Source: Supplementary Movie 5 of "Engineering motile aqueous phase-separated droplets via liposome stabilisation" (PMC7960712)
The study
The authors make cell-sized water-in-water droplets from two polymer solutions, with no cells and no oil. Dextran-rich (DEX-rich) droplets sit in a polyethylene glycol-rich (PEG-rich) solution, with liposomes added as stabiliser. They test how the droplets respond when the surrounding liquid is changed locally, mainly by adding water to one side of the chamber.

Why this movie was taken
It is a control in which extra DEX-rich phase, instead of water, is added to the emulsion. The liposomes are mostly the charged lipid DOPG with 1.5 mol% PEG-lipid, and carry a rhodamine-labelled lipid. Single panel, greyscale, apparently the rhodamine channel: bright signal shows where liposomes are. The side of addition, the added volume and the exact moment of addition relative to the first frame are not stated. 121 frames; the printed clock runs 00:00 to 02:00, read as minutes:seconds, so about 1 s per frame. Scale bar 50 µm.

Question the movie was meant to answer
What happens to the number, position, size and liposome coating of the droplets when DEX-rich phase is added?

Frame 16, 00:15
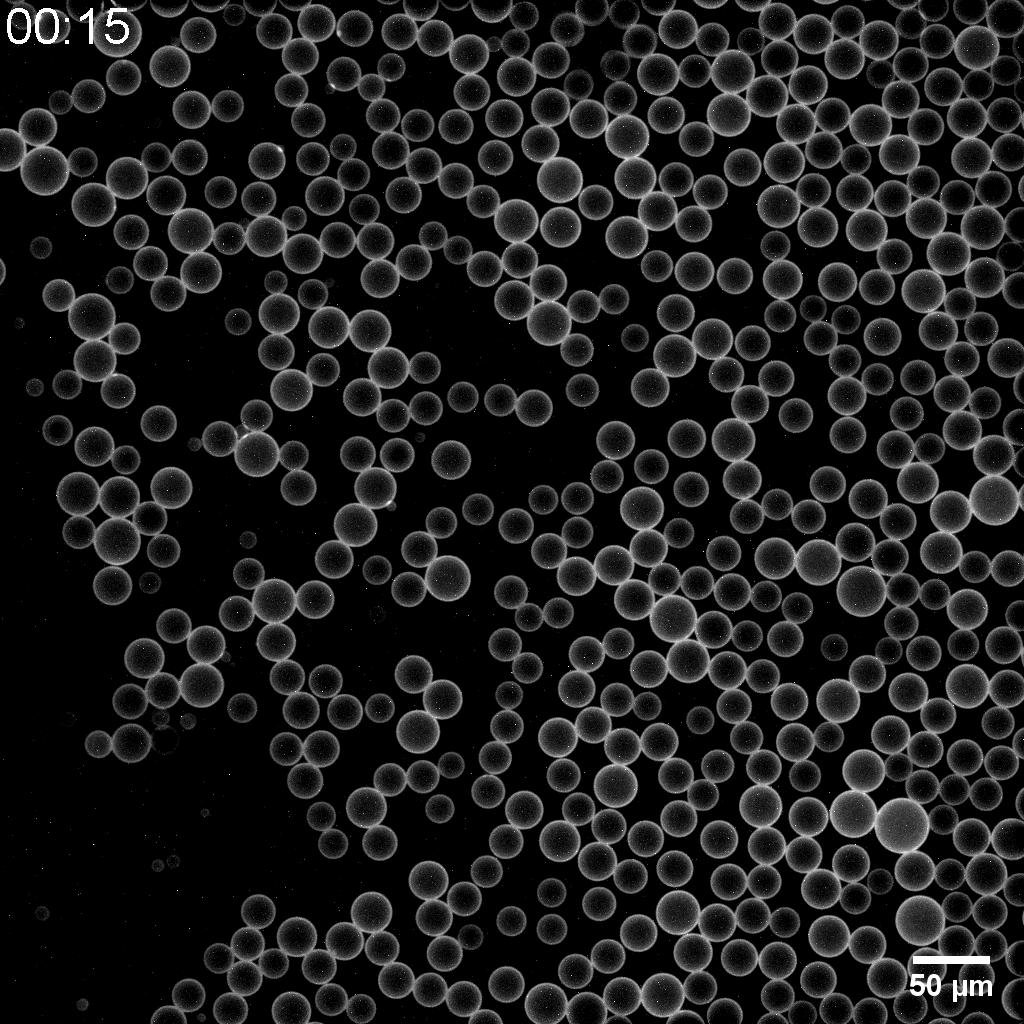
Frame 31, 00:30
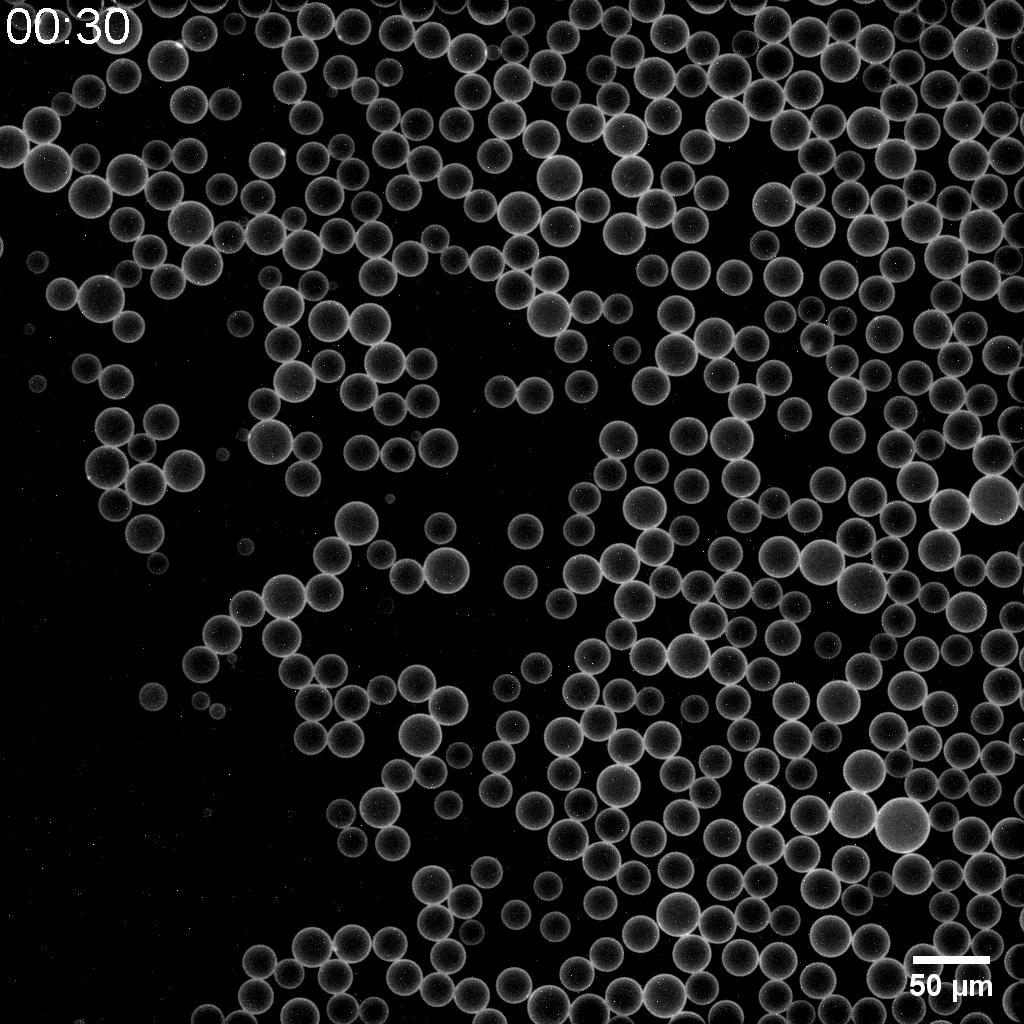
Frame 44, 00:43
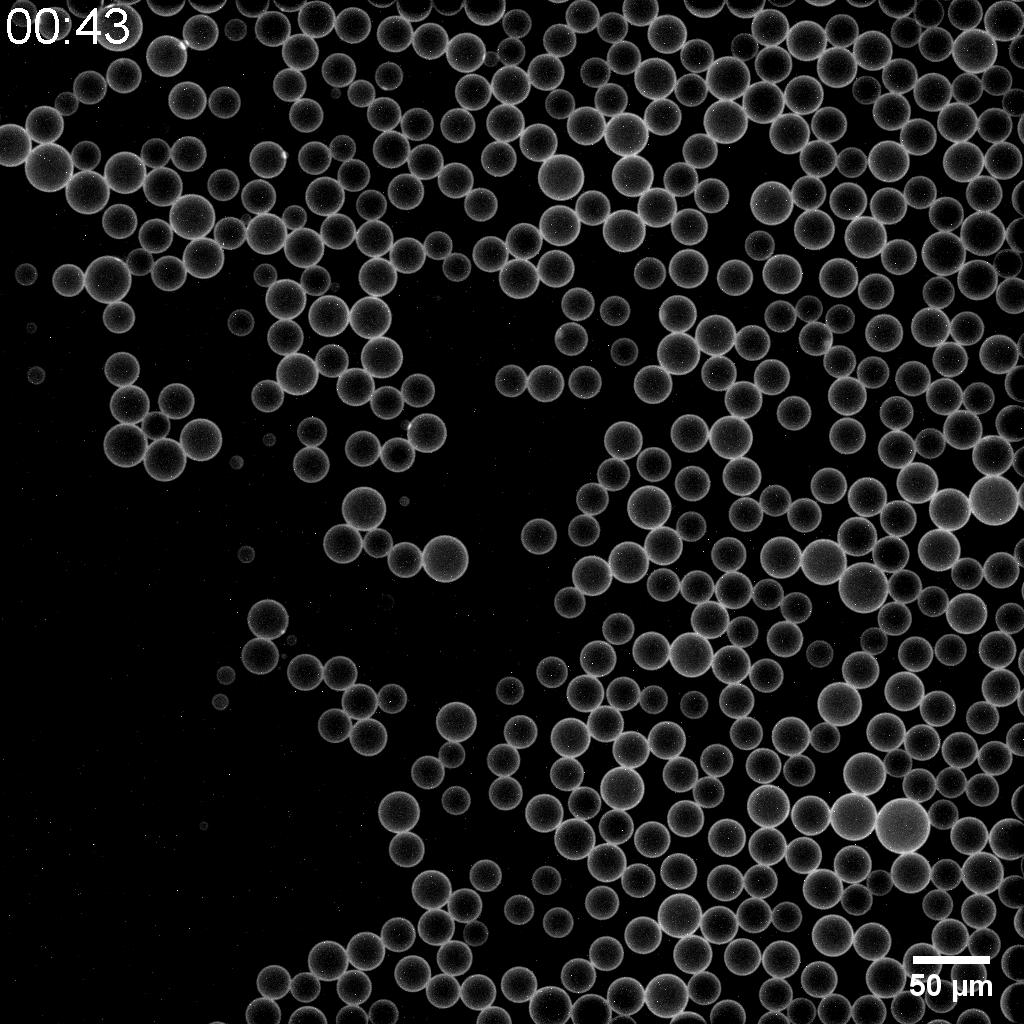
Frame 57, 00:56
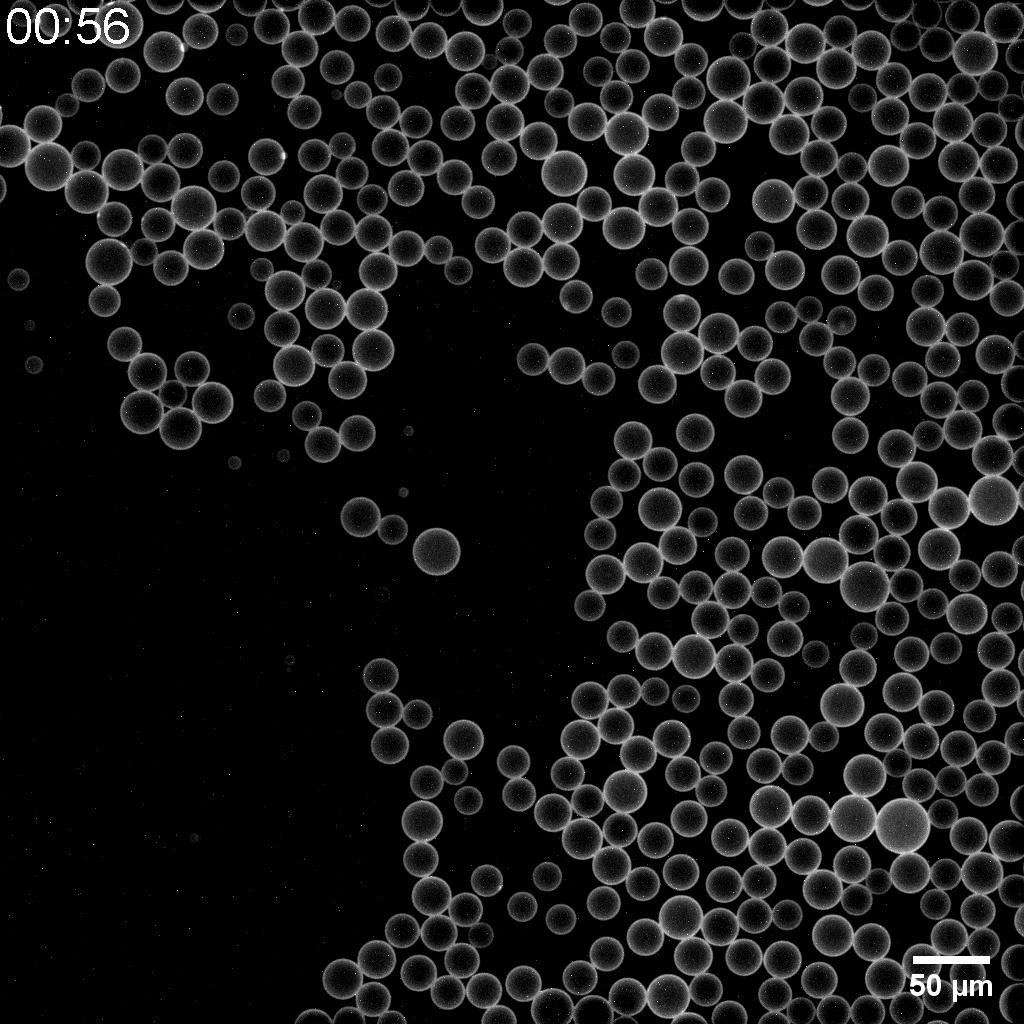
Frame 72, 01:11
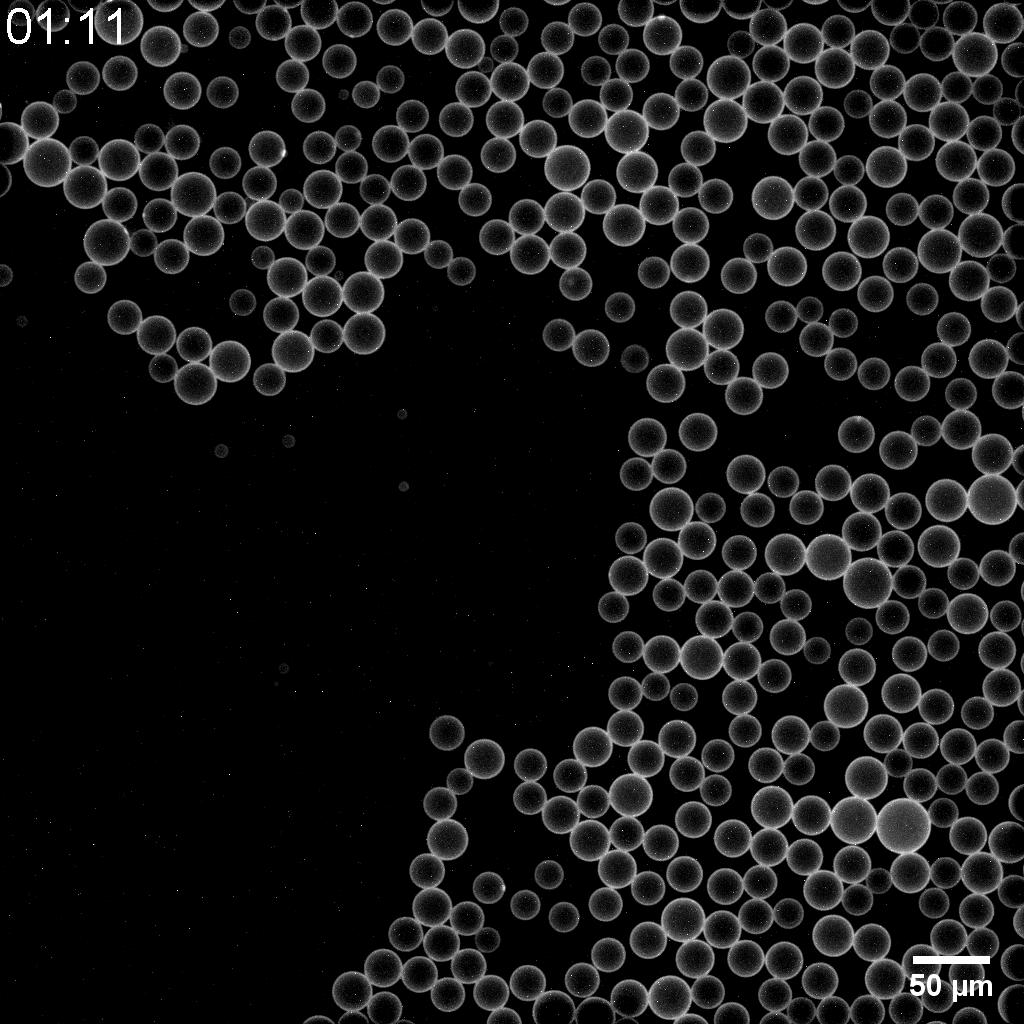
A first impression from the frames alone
Coated droplets touch for tens of seconds without merging, yet whole droplets vanish in about 1 s and no neighbour grows. Seen: droplets of about 20-30 µm are at full size in one frame and gone within one or two. Touching partners keep their size and continuous rims, and some lost droplets touch nothing in the plane. Established: a gain of volume by coalescence would enlarge the partner, and slow dissolution would shrink the droplet first. Inference: a coat-coat contact is stable, while contact with a bare or poorly coated DEX-rich surface out of plane is not. The coat would then block fusion only when both surfaces carry it. Unlike ordinary emulsion ageing, the emulsion loses droplets without coarsening. Departure from focus is not excluded.

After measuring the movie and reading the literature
Coated droplets vanish whole without feeding visible neighbours
After extra dextran-rich solution was added, all 164 liposome-coated droplets whose loss could be followed left the imaged plane without any visible neighbour growing, typically at full size and within about a second; where their contents went, and why, was not seen.

What cannot be tested comes first. Dextran is unlabelled, no z-stack exists, the added phase is not visible, and I found no statement of whether it carried liposomes. The destination of the lost droplets and the role of a bare surface are therefore inference.

What is seen is firm for this one field. Detections fall from 556 to 354 in two minutes while the size distribution stays fixed. In 164 clean losses the typical droplet holds its radius to its last frame and is at blank level in the next.

My first neighbour test could have missed mergers that broke a track. I therefore searched around each loss for any enlarged ring, without tracking. It found 0 of 164, and recovered 43 of 45 mergers injected into real frames. Separately, 250 of 268 touching neighbours were measurable and none grew by half the expected amount. Coated partners meanwhile stayed in contact for 33,371 pair-seconds without a convincing in-plane merger. The reader's example pair at 01:53 was in fact separated by a gap.

In 48 of 164 losses another droplet moved into the vacated disc within 10 s, against 0 of 164 live controls. There the volume left the plane. In the other 116, loss of the fluorescent coat alone is not excluded by this test.

The best explanation is fusion with continuous dextran-rich phase out of plane. Losses are about eight times more frequent per droplet beside the clearing. But 47 of 163 occurred more than 80 px away, no residue of the coats is seen, and some small rings persist in the clearing. Several contact sites, or wetting on a chamber wall, would fit as well. There is no sign of a cascade. I withdraw a faster time than about a second, because exposure is unstated.

Movie 4, with PEG-rich phase, showed no sudden losses by a crude test, but it is one movie with much denser packing. No second DEX-addition movie exists.

The paper says that DEX-rich addition eliminates many droplets and shows one still (Supp. Fig. 7). Figs 2 and 3 and the file descriptions add nothing on how droplets are lost. The nearest independent paper opened, PMC5062572, shows coat-blocked coalescence in the same polymer pair. PMC11948060 shows that sparse cover can suffice through bridges, which weakens the two-coats argument. What is left as new is the count: loss without an in-plane recipient, 164 of 164. Labelled dextran, z-stacks and coated-versus-bare addition would decide the rest.

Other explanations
Wetting and bursting on chamber floor or lid, or merging with a large out-of-plane droplet: about 17%, same pixel signature, not excluded.
Abrupt dissolution or interface collapse by local composition change: about 7%. Gradual shrinkage is excluded by constant radius; a very abrupt change is not.
Leaving focus intact: about 7%. Expected to shrink or blur the section first; radius is flat to the last frame and no lateral speed-up occurs. Vertical speed was not measured; slow sinking is judged too slow by inference.
Coat shed, droplet remains: about 4%. Excluded in the 48 overlapped cases.
In-plane coalescence: 0 of 164, with 43 of 45 injected mergers recovered. Rejected for this plane.
Cascade between neighbours: 3 adjacent losses within 1 s, 5.9 expected, 95% range 2-10.5. Not supported.

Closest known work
PMC7960712 (source, opened): same experiment; reports bulk elimination and coat-dependent stability. Left as new: per-droplet measurement that 0 of 164 losses had an in-plane recipient.
PMC5062572 (opened): nearest independent paper; fibril-coated dextran-in-PEG droplets almost stop coalescing. Same polymer pair and coat protection; different coat, no added dispersed phase reported in the passages read.
PMC11948060 (opened): oil droplets with under 3% particle cover remain stable in contact through particle bridges. It weakens the assumption that both surfaces need a full coat.
PMC12348698 (abstract only): oil-droplet-stabilised dextran-in-PEG emulsion.
Nine searches found no report of coated water-in-water droplets lost to added bulk phase; the searches cover only open titles and abstracts. Coalescence of drops with their own bulk phase is established emulsion science.

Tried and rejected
Tracked-neighbour test alone: could miss mergers that break tracks; replaced by the tracking-independent test and injected control.
Cascade: no excess.
Interior dimming before loss as a sign of the cap opening first: 19 of 164 (11.6%) against 1.5% of controls, but loss during exposure plus black-level clipping can explain it.
Loss in about 0.1 s: withdrawn, since exposure is unknown.
Size selectivity: 3 events for R 6-12 px (0.0089/s), against 0.0037-0.0055/s for larger sizes; too few.
Growth control in another movie: one uncoated pair in Movie 7 merged and the larger grew from about 33 to 37-38 px, noisy fit, different imaging.

